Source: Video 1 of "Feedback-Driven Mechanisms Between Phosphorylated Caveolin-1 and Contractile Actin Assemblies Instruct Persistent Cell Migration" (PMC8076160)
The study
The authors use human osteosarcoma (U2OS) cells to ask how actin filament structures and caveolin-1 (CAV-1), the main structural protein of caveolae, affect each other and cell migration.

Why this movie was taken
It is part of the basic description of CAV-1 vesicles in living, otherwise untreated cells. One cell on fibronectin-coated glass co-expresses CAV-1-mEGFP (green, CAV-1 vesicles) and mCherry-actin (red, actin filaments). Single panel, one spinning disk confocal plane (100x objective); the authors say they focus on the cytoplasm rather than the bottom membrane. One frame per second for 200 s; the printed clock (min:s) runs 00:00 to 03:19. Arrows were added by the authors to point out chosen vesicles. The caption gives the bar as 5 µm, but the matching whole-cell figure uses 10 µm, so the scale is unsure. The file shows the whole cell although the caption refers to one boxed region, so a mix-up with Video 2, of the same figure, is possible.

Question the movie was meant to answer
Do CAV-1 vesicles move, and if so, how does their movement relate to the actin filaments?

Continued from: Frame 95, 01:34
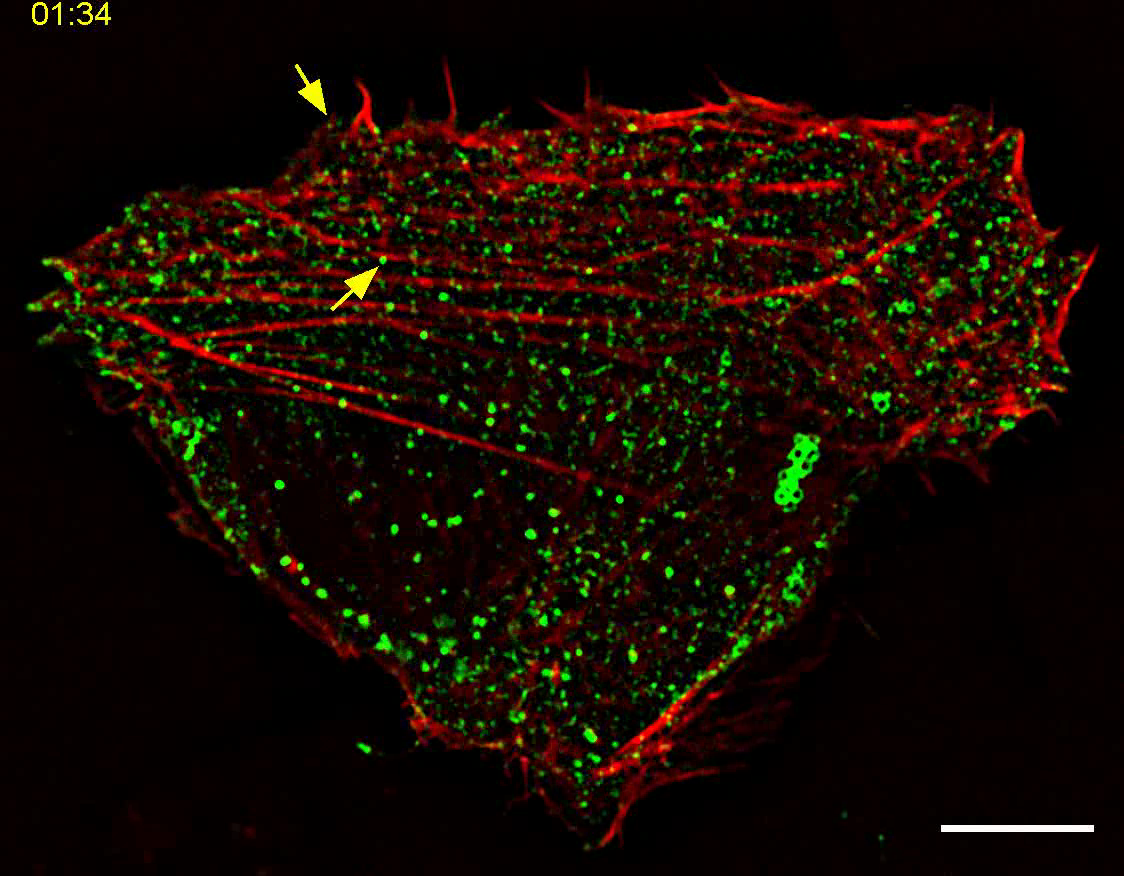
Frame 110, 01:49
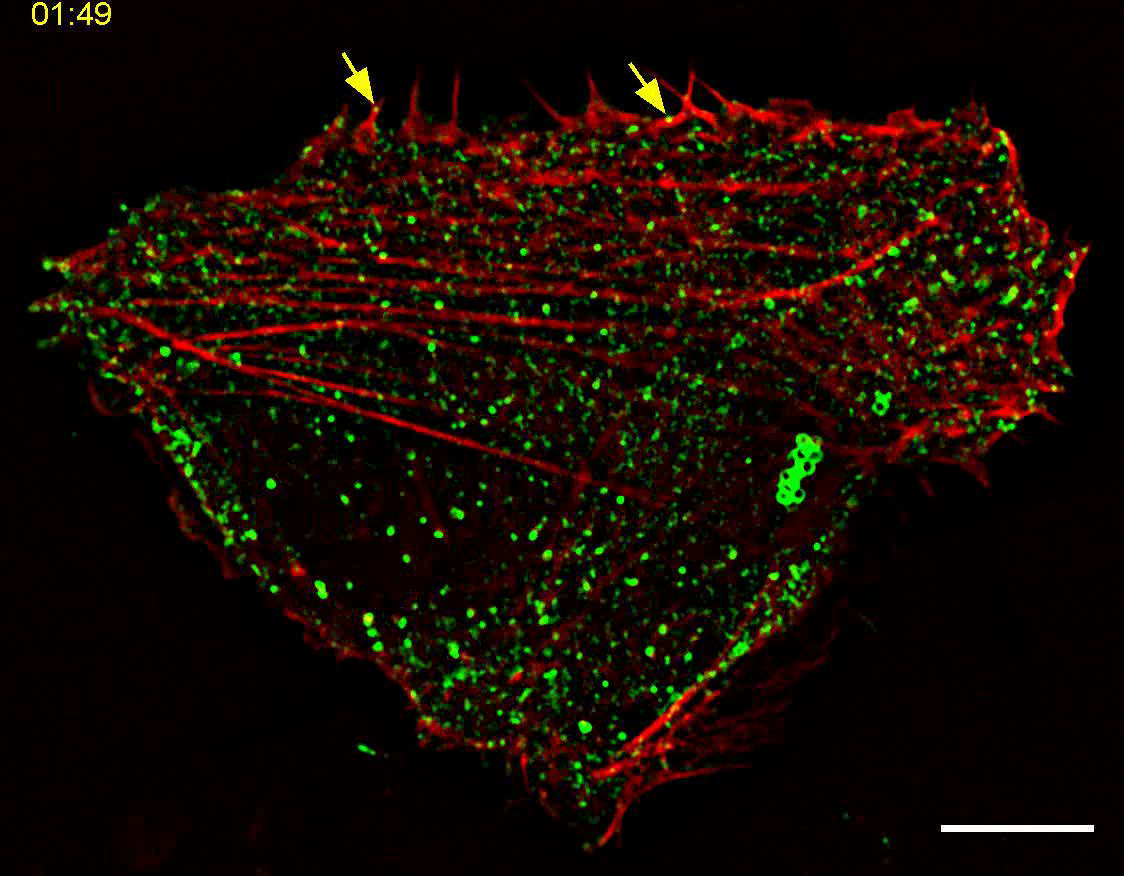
The cell now moves two CAV-1 carriers along its actin-lined margin, while others nearby stay with their actin. At the narrow end, a newly marked carrier advances about 2 µm along the edge between 01:35 and 01:39 and merges with the CAV-1-rich tip, where it can no longer be told apart. That speed, about 0.5 µm/s, fits motor transport, on unlabelled microtubules or perhaps by myosin on the marginal actin. The upper-margin carrier flagged at 01:34 shifts a similar distance along the edge toward the narrow end, mostly in five seconds, then slows. Edge-associated carriers can therefore travel.

A third carrier sits near the tip of a short actin spike and sinks by almost a micrometre as the spike shortens, another sign that carriers can be carried passively with membrane or actin. A fourth shifts by less than half a micrometre beside the upper rim as that bundle thins and forked spikes rise next to it. The carrier at the strand-bundle junction stays on its bundle at least until 01:46, after losing its arrow at 01:39, and the CAV-1 rings stay put.

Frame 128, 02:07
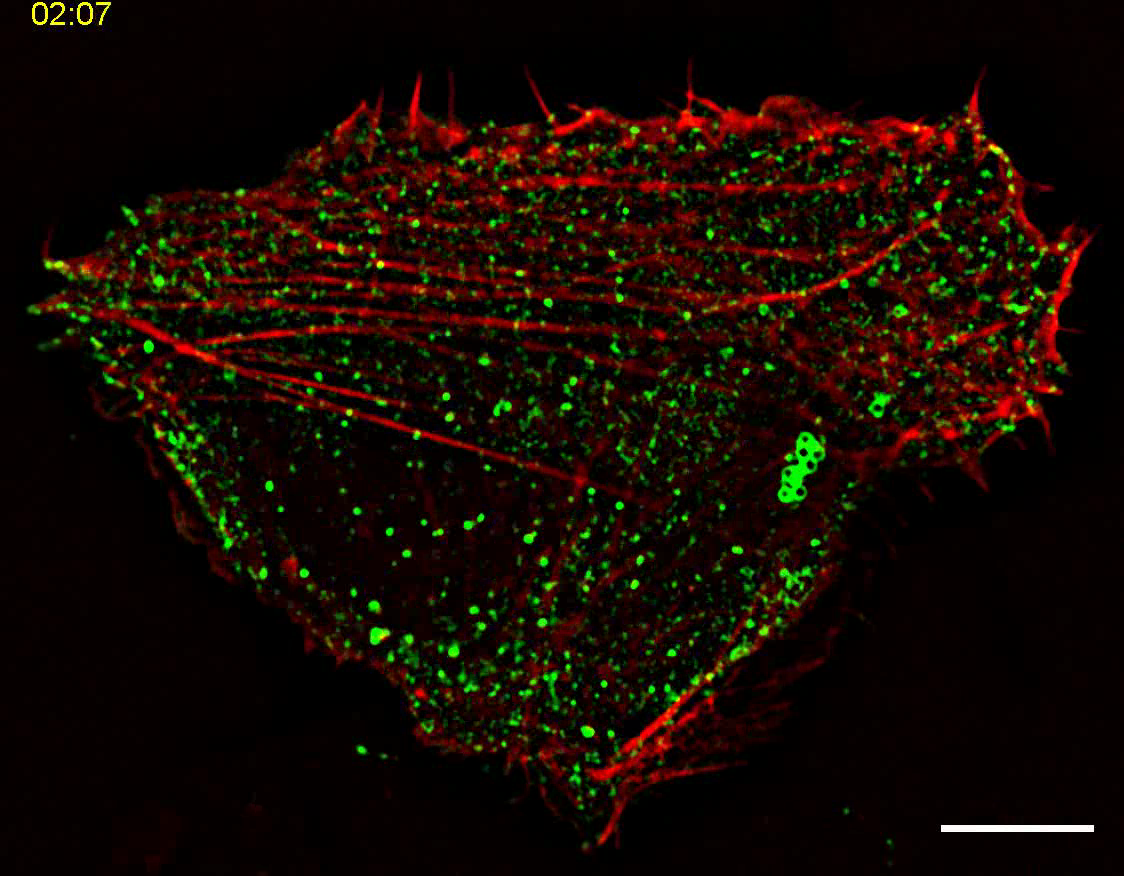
The cell extends one corner of its broad end again while carrying a rim-associated CAV-1 carrier slightly inward. After the earlier collapse at that corner, a new spike emerges from about 01:55 and reaches roughly 1–2 µm by 02:07, probably by formin- or Ena/VASP-driven elongation. CAV-1 signal stays on the adjoining curved rim throughout. Along the upper margin, a small rounded fold rises from about 01:58.

The last arrowed carrier sinks only about 0.5 µm before its mark disappears after 02:03. The base of the neighbouring forked spikes settles inward over a similar distance, so retracting membrane or actin flow more likely moves it than a motor. This adds to the cases of passive carriage by the edge.

Deeper in, the ring row and several large cell-body carriers hold position, but a large carrier below the converging fibres drifts about 0.5–1 µm toward the narrow tip. The long fibres go on creeping inward, at about 0.8 µm/min. The curved stress fibre looks thinner, through either partial disassembly or a focal shift.

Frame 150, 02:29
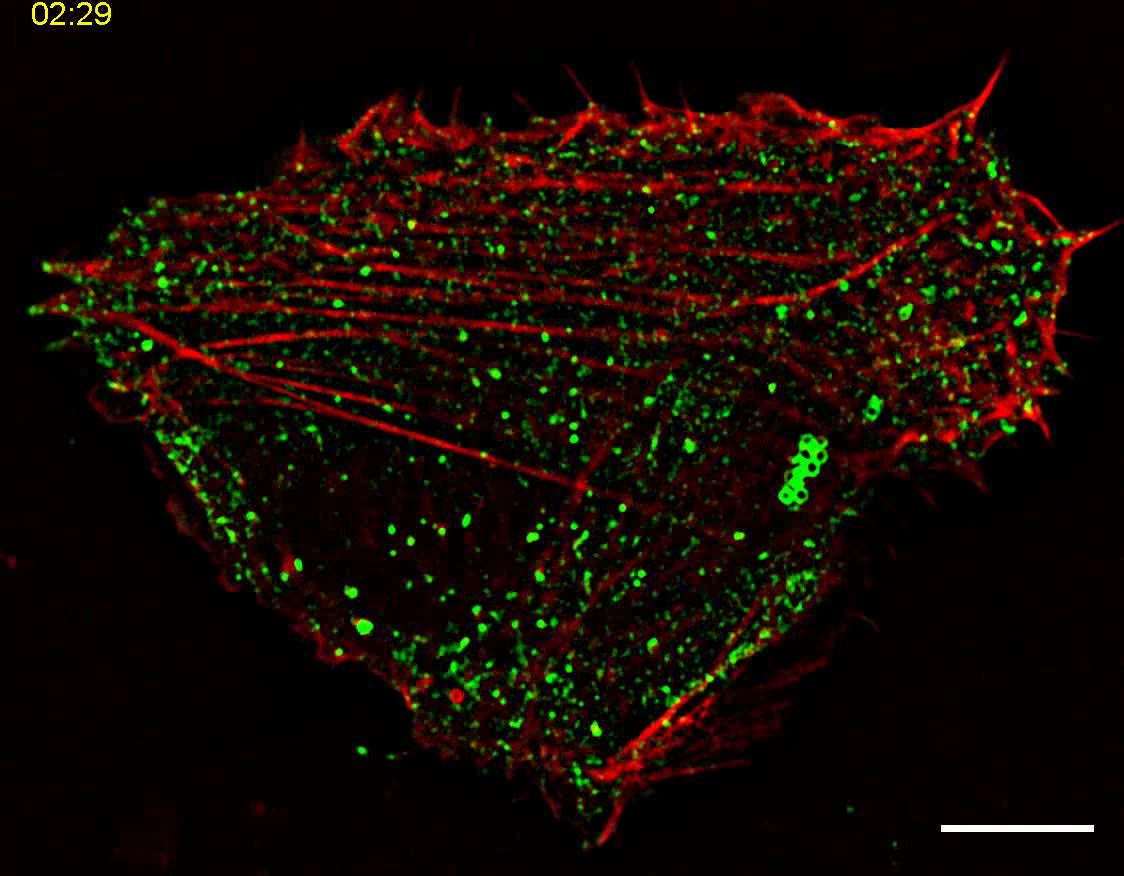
The cell pushes two corners of its broad end outward while the CAV-1 signal between them breaks up. The upper spike lengthens and leans outward, its tip shifting about 1–2 µm, and its base joins a stronger concave bundle along the margin. Elongation by formins or Ena/VASP probably drives the growth, while tension curves the bundle. The second corner also extends gradually by 1–2 µm. Between them, the CAV-1-lined rim seen earlier dims and breaks into separate puncta by 02:29, so that association was not stable. Inward movement, lateral dispersal or a focal shift could explain its loss.

Near the lower margin of the cell body, a large carrier shifts about 1.2 µm away from the lower tip, partly in a step at 02:10–02:14 and partly in a slower creep to 02:25, then wobbles. Close by, a round actin-rich body without obvious CAV-1 becomes distinct at about 02:11 and persists; it may be an actin-coated endosome or a ruffle entering the plane. The ring row and the large carrier below the converging fibres hold position, while the long stress fibres keep creeping inward by about 0.3 µm.

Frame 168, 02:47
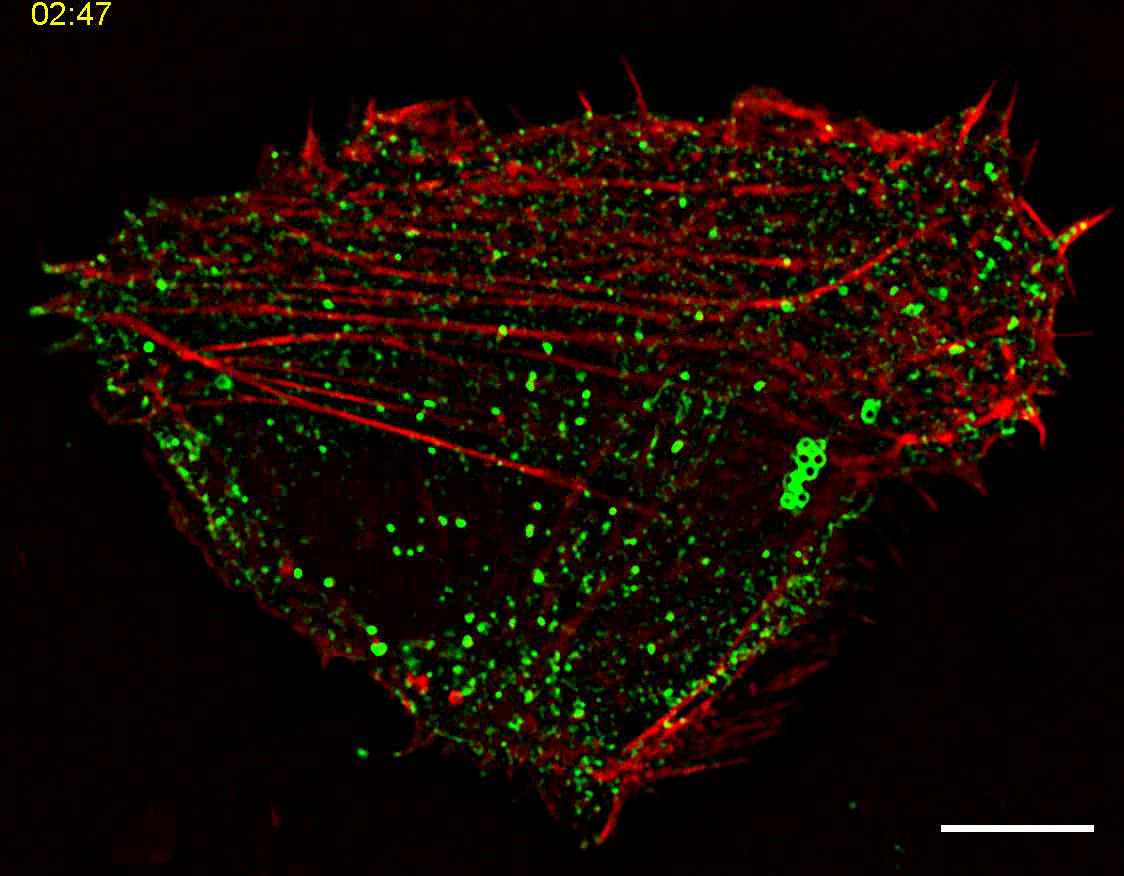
The cell starts to contract its lowest stress fibre from within, and dismantles the actin corner it had just built. From about 02:37, bright markings along the fibre slide toward the narrow end, by some 2–3 µm at 02:47, while the inner end stays joined to a bright actin node on an oblique strand. Shortening on one side of a fibre that is still held at the other must stretch the stretch in between. From other work, fibroblast stress fibres undergo spontaneous strain events in which a region thins and elongates (PMC3749209), so this fibre may be starting to fail.

The upper spike at the broad end keeps most of its length until about 02:44, then shortens by 1–2 µm, and the concave bundle at its base loosens into a patchier rim. Separate spikes emerge beside it from about 02:38. Near the narrow end, an upper-margin fold spreads into a broader actin-edged ruffle.

The large CAV-1 carrier at the lower margin reverses: it travels 1.7–1.9 µm back toward the cell's lower tip, mainly from 02:32 to 02:38, then creeps. Reversal fits opposing motors or a passive push by the edge better than steady transport. A second compact actin-rich body stands out nearby from 02:35. The ring row and large carrier below the converging fibres stay parked.

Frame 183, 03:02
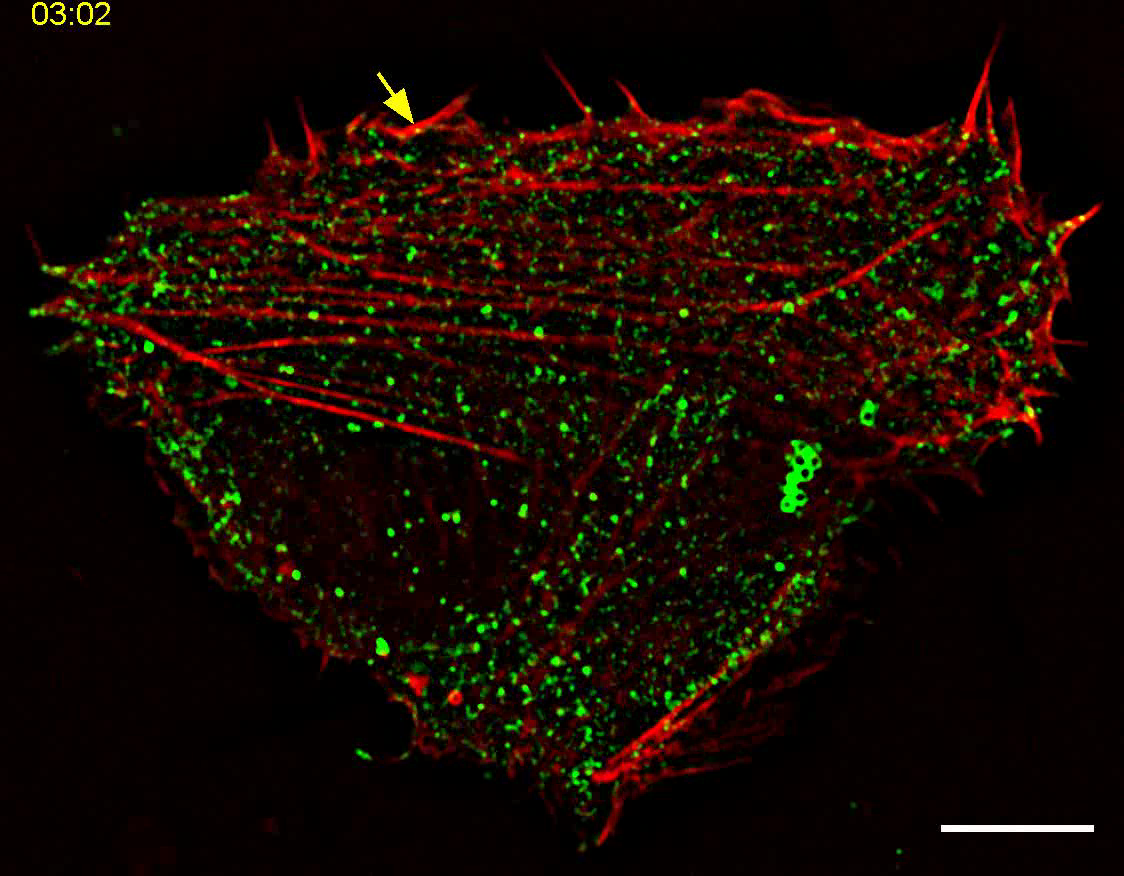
The cell loses the inner anchorage of its lowest stress fibre, which snaps back toward the narrow end. The last link between the fibre and the actin node thins and is gone by about 02:55; by 03:02 the free end has retreated about 4 µm, while the node and its oblique strand stay where they were. Markings all along the fibre move the same way at 0.15–0.4 µm/s, faster toward the free end, so the fibre is shortening along its length rather than dissolving or slipping out of focus. Myosin contraction that is no longer resisted, with elastic recoil, probably drives it. In other work, strain sites that fail to repair end in permanent retraction of both ends (PMC3749209).

Along the upper margin, one spike grows steadily by 1.5–3 µm, compatible with formin- or Ena/VASP-driven elongation; a CAV-1 punctum remains near its base. The tall corner spike gains a similar length, mostly between 02:54 and 02:57, perhaps because an existing spike swung into the plane.

Small CAV-1 puncta form rows roughly parallel to the oblique strands, suggesting that actin, or parallel microtubules, organises them. The large lower-margin carrier stalls, and the CAV-1 ring row holds. A carrier arrowed from 02:59 overlaps the upper fold, too briefly to judge its motion.

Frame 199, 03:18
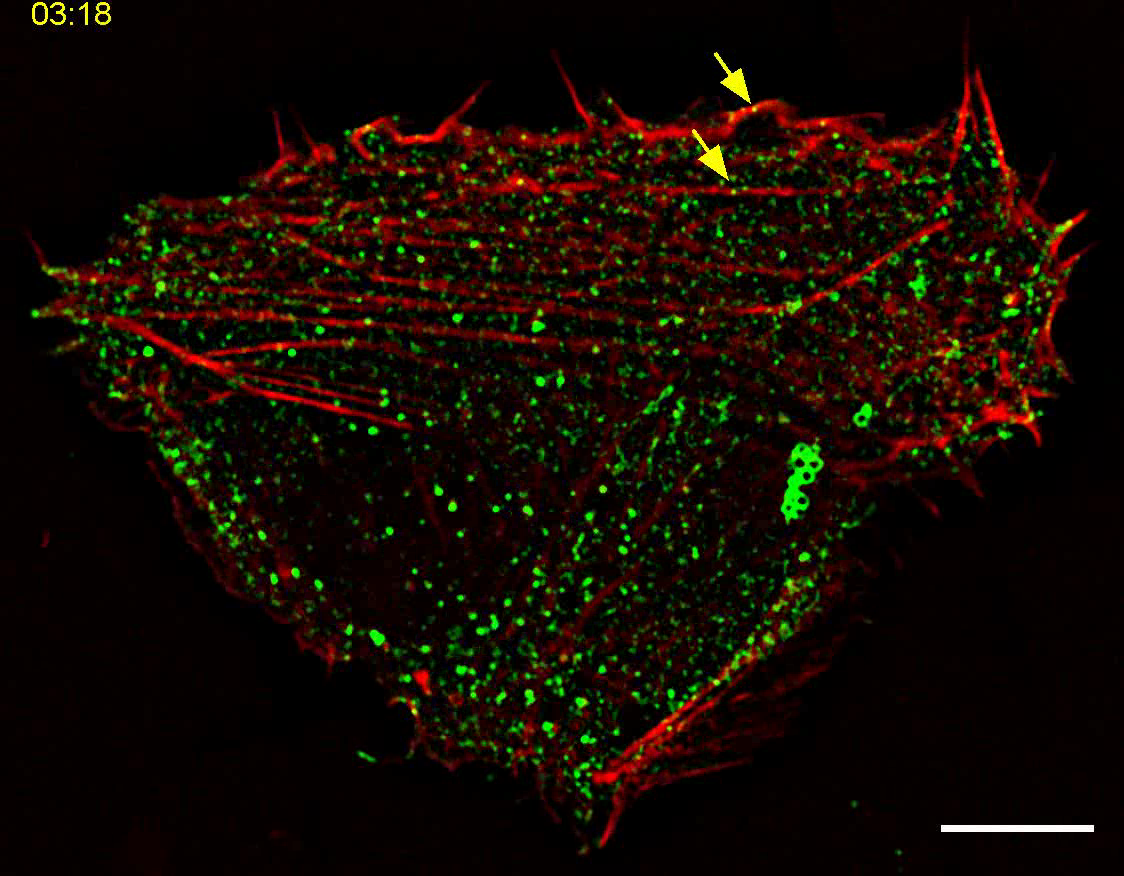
The cell reels in its freed stress fibre and moves one CAV-1 carrier along another. The free end of the lowest fibre retreats a further 7–8 µm, at roughly 0.4–0.5 µm/s without slowing, and the markings along it keep sliding toward the narrow end. Laser-cut stress fibres are usually described as relaxing toward a plateau (PMC4559901), so this steady pace hints at continued myosin-driven shortening or gradual release of side attachments. Neighbouring fibres do not follow it.

A carrier just beside the upper long bundle reaches it by about 03:08 and stays on it, arrowed from 03:11, until 03:13. It then slides 1.1–1.2 µm toward the narrow end by 03:18, about 0.2 µm/s. The bundle itself drifts far more slowly, mostly sideways, and its landmarks stay put, so retrograde flow does not account for this slide; myosin, a sliding tether or a parallel microtubule could. U2OS cells elsewhere showed CAV-1 vesicles that run along actin and then dwell (PMC8800513).

The two arrowed carriers in the actin-rich upper folds shift only slightly while marked, even as the folds curl and arch. At the corner, the tall spike swings gradually by 1–2 µm toward the narrow end, supporting tilting rather than simple growth. The CAV-1 ring row stays parked.

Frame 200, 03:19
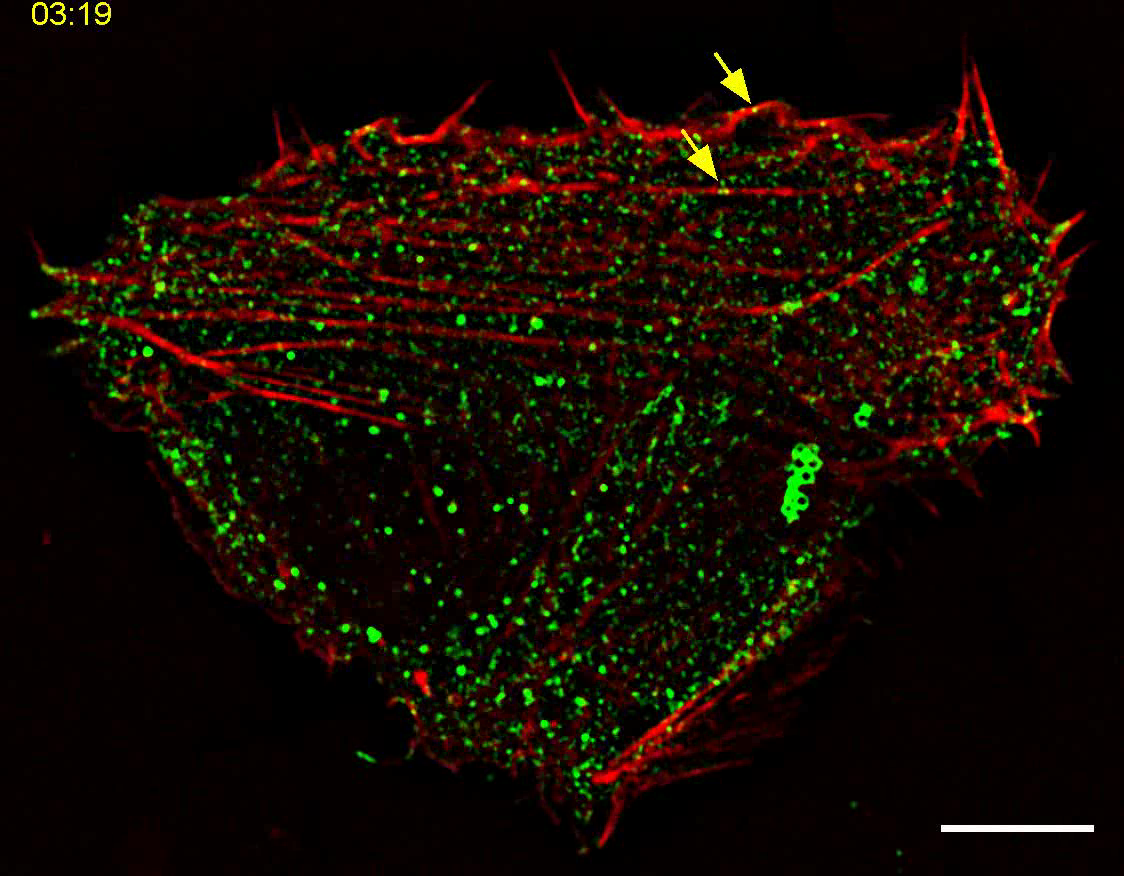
The cell keeps its bundle-associated CAV-1 carrier moving. In this last second the arrowed vesicle covers about 0.5–0.7 µm along the upper stress fibre toward the narrow end, roughly half of what it did in the whole five seconds before, so its motion is uneven. The fibre's brighter stretches stay put, further evidence that the carrier slides relative to the actin. The authors' companion clip of these seconds describes the vesicle as moving by retrograde flow with contractile arcs; yet the arcs here drift only about 1 µm per minute, so flow alone seems too slow. That pace suits dynein or kinesin on a parallel microtubule, and perhaps a fast processive myosin. The carrier now looks like two touching spots, possibly a neighbouring punctum or motion during the exposure.

The arrowed carrier in the upper fold and the CAV-1 ring row hold position. Across the movie, then, CAV-1 carriers move in two ways: many near the fibres creep inward as the fibres flow, and a few make short, fast, intermittent runs. Whether actin holds or guides them directly remains a guess, because microtubules are unlabelled and neither system was perturbed here.

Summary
This U2OS cell holds CAV-1 carriers within a tense actin framework that flows inward. Long stress fibres converge on the narrow end and keep their arrangement, but most creep sideways toward the cell body at about 0.7–1.1 µm/min from 00:00 to 03:19, while the lower tip and the row of CAV-1 rings hardly move. Spikes and folds along the upper margin repeatedly grow, tilt and collapse, notably around 01:08–01:20, 01:24–01:34 and 02:44–03:02. From about 02:37 the lowest fibre contracts from within, loses its inner anchorage by about 02:55 and retracts more than 10 µm by the end.

Many carriers among the fibres drift inward with them. A vesicle at a strand-bundle junction (arrowed 00:30–01:38) rides its bundle, twice dropping into the gap and returning. Fast runs interrupt this: one carrier leaves a bundle by 00:05, its neighbour shuttles about 3 µm beside the lowest fibre (00:11–00:48), another reaches the narrow tip at 01:35–01:39, one near the lower margin moves one way (02:10–02:25) and then back (02:32–02:38), and one slides along a stress fibre from 03:13. Some edge carriers sink with retracting actin.

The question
Partly answered. CAV-1 carriers do move, in two ways. Most movement among the fibres is slow inward drift: puncta that could be followed there moved at about 0.5–0.9 µm/min in the same direction as the bundles, against 0.15 µm/min low in the cell body. A few carriers make short runs of 0.2–0.8 µm/s, some along bundles and some away from them. This resembles the "dwelling" and "go and dwelling" vesicles described on actin in U2OS cells, where formin inhibition slowed movement (PMC8800513).

The shared drift fits actin carrying or caging many vesicles, but cytoplasm moving with the fibres would look similar. The final slide is too fast for the flow alone. Overlap is expected by chance among so many puncta, the authors chose the arrowed ones, and the smallest cannot be tracked in one plane. Without labelled microtubules or perturbation, the movie cannot show that actin causes either pausing or transport.

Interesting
1. The lowest stress fibre pulls free of a fixed actin node and shortens at up to 0.4–0.5 µm/s without slowing (02:37–03:19). Markings inside it move too, faster toward the free end, so neither focal drift nor disassembly explains it. I am confident of the release, less of its cause. Zyxin or paxillin labelling would test for a failed strain site (PMC3749209), and blebbistatin for myosin.

2. A small CAV-1 ring cluster in the broad end drifts about 3 µm toward the stationary ring row, nearly matching the inward movement of the nearby curved fibre. Actomyosin flow probably carries it; I am fairly sure of the match, less of the attachment. Blebbistatin should stop both together.

3. CAV-1 puncta form rows parallel to fine oblique strands in the cell body (02:47–03:19). Actin or microtubules could align them, or the focal plane could be reaching a surface with aligned caveolae. I am fairly sure of the rows, unsure of the cause. Z-stacks with cavin-1 and tubulin labels, then latrunculin or nocodazole, would separate these.

